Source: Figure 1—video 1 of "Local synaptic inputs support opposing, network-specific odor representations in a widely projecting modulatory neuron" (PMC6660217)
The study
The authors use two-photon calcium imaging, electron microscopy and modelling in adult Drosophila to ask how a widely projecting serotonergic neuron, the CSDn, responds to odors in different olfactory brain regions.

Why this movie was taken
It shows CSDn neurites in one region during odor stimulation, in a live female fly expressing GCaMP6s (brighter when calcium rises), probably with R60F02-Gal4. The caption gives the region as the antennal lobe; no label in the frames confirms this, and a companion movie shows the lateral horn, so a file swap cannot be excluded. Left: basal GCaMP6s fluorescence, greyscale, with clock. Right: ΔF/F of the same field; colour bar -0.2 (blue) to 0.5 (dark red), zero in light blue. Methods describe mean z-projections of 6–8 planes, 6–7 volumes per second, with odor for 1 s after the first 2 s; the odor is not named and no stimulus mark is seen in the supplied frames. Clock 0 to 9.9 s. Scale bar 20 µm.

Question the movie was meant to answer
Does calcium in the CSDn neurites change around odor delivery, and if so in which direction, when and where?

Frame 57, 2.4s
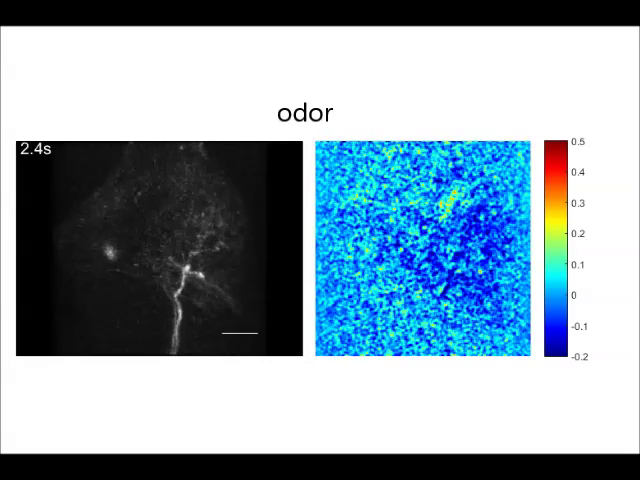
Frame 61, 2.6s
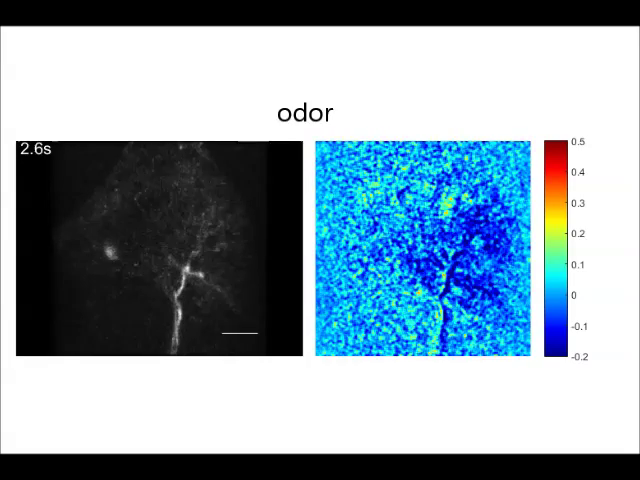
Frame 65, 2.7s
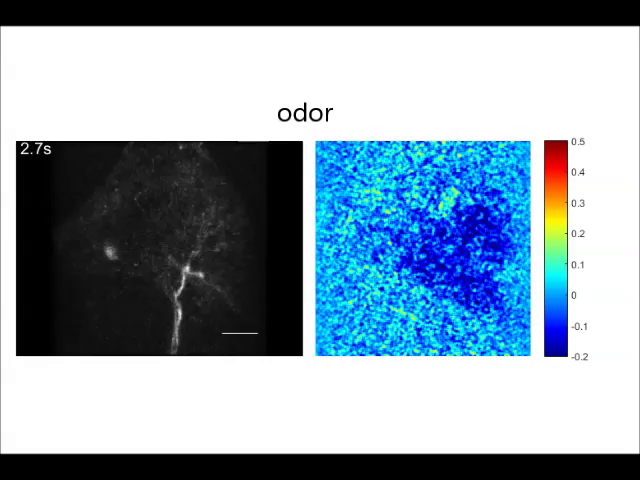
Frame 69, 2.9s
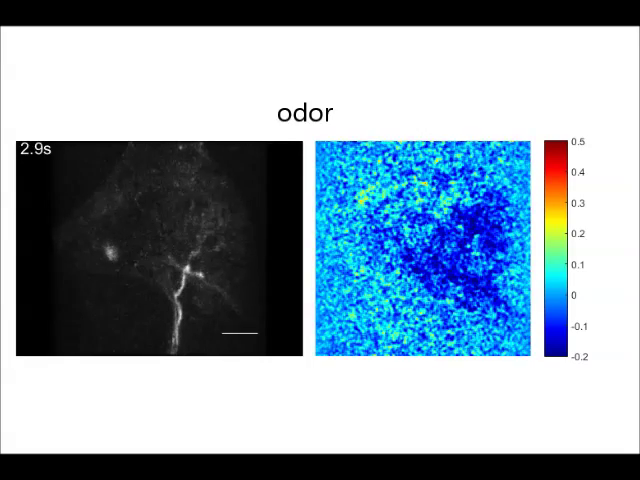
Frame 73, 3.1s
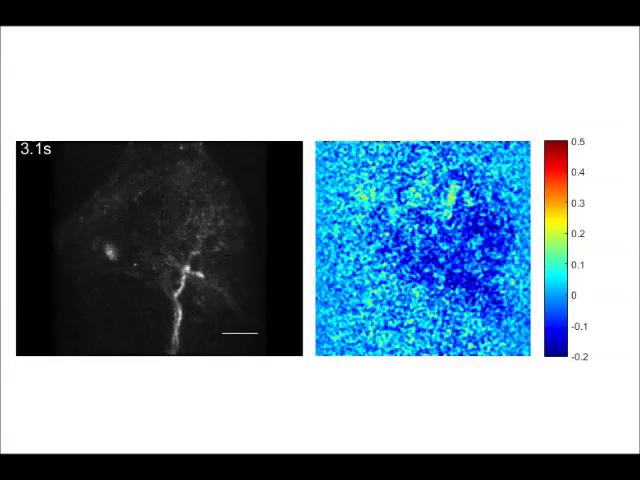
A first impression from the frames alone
The calcium fall stops near the bend along one continuous thick neurite. Seen: the loss includes the thick stretch just inside the arbor (about -0.10 to -0.12 in my earlier measurements), while the same neurite below the bend loses only about 0.02. Established: passive spread and local synaptic inhibition can make calcium differ between compartments. Inference: inhibition may act within the neuropil and weaken or fail to spread outward, letting one wide-field neuron signal differently in different regions. Fine branches overlying the thick stretch in the z-projection could exaggerate its apparent loss.

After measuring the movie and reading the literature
Calcium dip weakens where the arbor ends
In one trial from one fly, the map of calcium change shows an odor-evoked drop of about 11-12% along a serotonin neuron's thick branch inside its arbor and about 3-4% just outside, but the raw images of the same trial do not confirm that step once background is removed.

CSDns are a pair of serotonergic neurons; each has its main arbor in the antennal lobe opposite its soma, where odors inhibit it. The first reader reported that the calcium fall includes the thick neurite inside the arbor and stops near the bend where it leaves, and suggested that inhibition fails to spread outward.

The test that matters most cannot be run: single-plane imaging with a red reference. The nearest substitute went against the claim. In the raw greyscale panel, with local background removed, the neurite inside loses more than outside in only 3 of 5 odor volumes, averaging -0.001 at frames 65-73, no different from placebo windows (11 of 44 as low). Against the brighter strand alone, 2 of 5.

In the delta-F/F map the difference is clear within this trial: 5 of 5 volumes, none of 44 placebo windows as low. Loss is -0.124 inside and -0.042 below at frames 61-69. Frame 61 contains a 0.46-pixel sideways jump, but at frames 65-73, nearly still, the values are -0.111 and -0.034. All this is one trial of one fly. The map is a filtered ratio, in which nearby branches can bleed onto the neurite. A simulation of that did not produce the full step, but it cannot see branches lying exactly on the neurite.

'Stops near the bend' is too strong. Loss continues below (-0.042 near, -0.025 far), and the fitted transition could lie anywhere from y130 to y153 with an uncertain width. In the paper's maps, by eye, blue lines continue below the arbor for some odors.

'One continuous neurite' is also doubtful. Two ridges run below the bend and a thin fibre joins them, as in Fig 1B. That one belongs to the other CSDn is inferred.

The mechanism is untested. Weaker calcium loss outside does not mean weaker voltage inhibition: the paper reports somatic inhibition, and cutting the path to the lateral horn increases responses there; GABA on the lobe hyperpolarises the soma.

The paper asks the compartment question and plots the border (10 of 12 stimuli by eye, one preparation) without a profile along the exit neurite. Localised calcium in a wide-field fly neuron is known in APL. What remains new is small: a graded fall-off in one ratio map, most likely a fading of lobe inhibition (about 55%), with projection overlap the main rival (about 30%).

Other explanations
1. Overlying fine branches plus the 4x4-pixel filter create the whole step (about 30%). For: background-subtracted raw step indistinguishable from zero; mean projection and filtering in Methods; the step centre overlaps the arbor edge on the left flank (y149, range 130-162; right flank y144). Against: a simulation with uniform -0.04 neurite loss gives -0.046 to -0.053 inside, against -0.122 measured; but it assumes a 24% background share and cannot see branches exactly on the neurite.
2. Dilution by a second neurite alone (about 10%). For: two ridges; the parallel strand loses little in the uncorrected delta-F/F panel; raw loss of the brighter strand equals that inside. Against: in the delta-F/F panel the brighter strand still loses less than the inner stretch, 5 of 5 volumes; the thin fibre loses -0.063 in the raw panel though -0.006 in the other.
3. A barrier at the bend that blocks voltage (about 3%). Against: loss continues below; width not shown to be abrupt; ablation and somatic recordings show that inhibition leaves the lobe.
4. Motion as sole cause (about 2%). Sideways motion excluded by frames 65-73; z-motion untestable.

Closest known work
Nearest, opened: PMC6660217 (source). Same neuron and movie, lobe inhibition, local-versus-spread question. Left as new: only a measured, single-trial fall-off along the exit neurite in the delta-F/F map, not confirmed in the raw panel.
PMC5030083 (opened, passages): odors inhibit the CSDn; GABA on the lobe opposite the soma hyperpolarises the recorded soma, so voltage travels out. Differs: voltage, no imaging of this neurite.
PMC7541083 (opened, passages): in the APL neuron locally evoked calcium is undetectable at the far site; spatial attenuation in a wide-field fly neuron. Differs: other neuron, evoked excitation.
PMC2129096 (opened, passages): CSDn anatomy, one per side, main terminals in the opposite lobe.
PMC6617802: seen in search only. A CSDn wiring paper I recall was not found.

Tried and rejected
Saturation of the ridge (none). Panel misregistration (best offset 0-1 px, r 0.82). Sideways motion as sole cause (frames 65-73). Overlay simulation: does not reproduce the full step, but the raw background-subtracted test failed to support the step. Strand separation by motion regression: inconclusive. Abrupt stop at the bend: not supported by the fit. My earlier statement that the step 'lies at the bend' and fades over '~20 um' is withdrawn as too precise. Lateral-horn movie profile: not attempted because of motion edges. A check failed (missing module) and was rerun as a check.

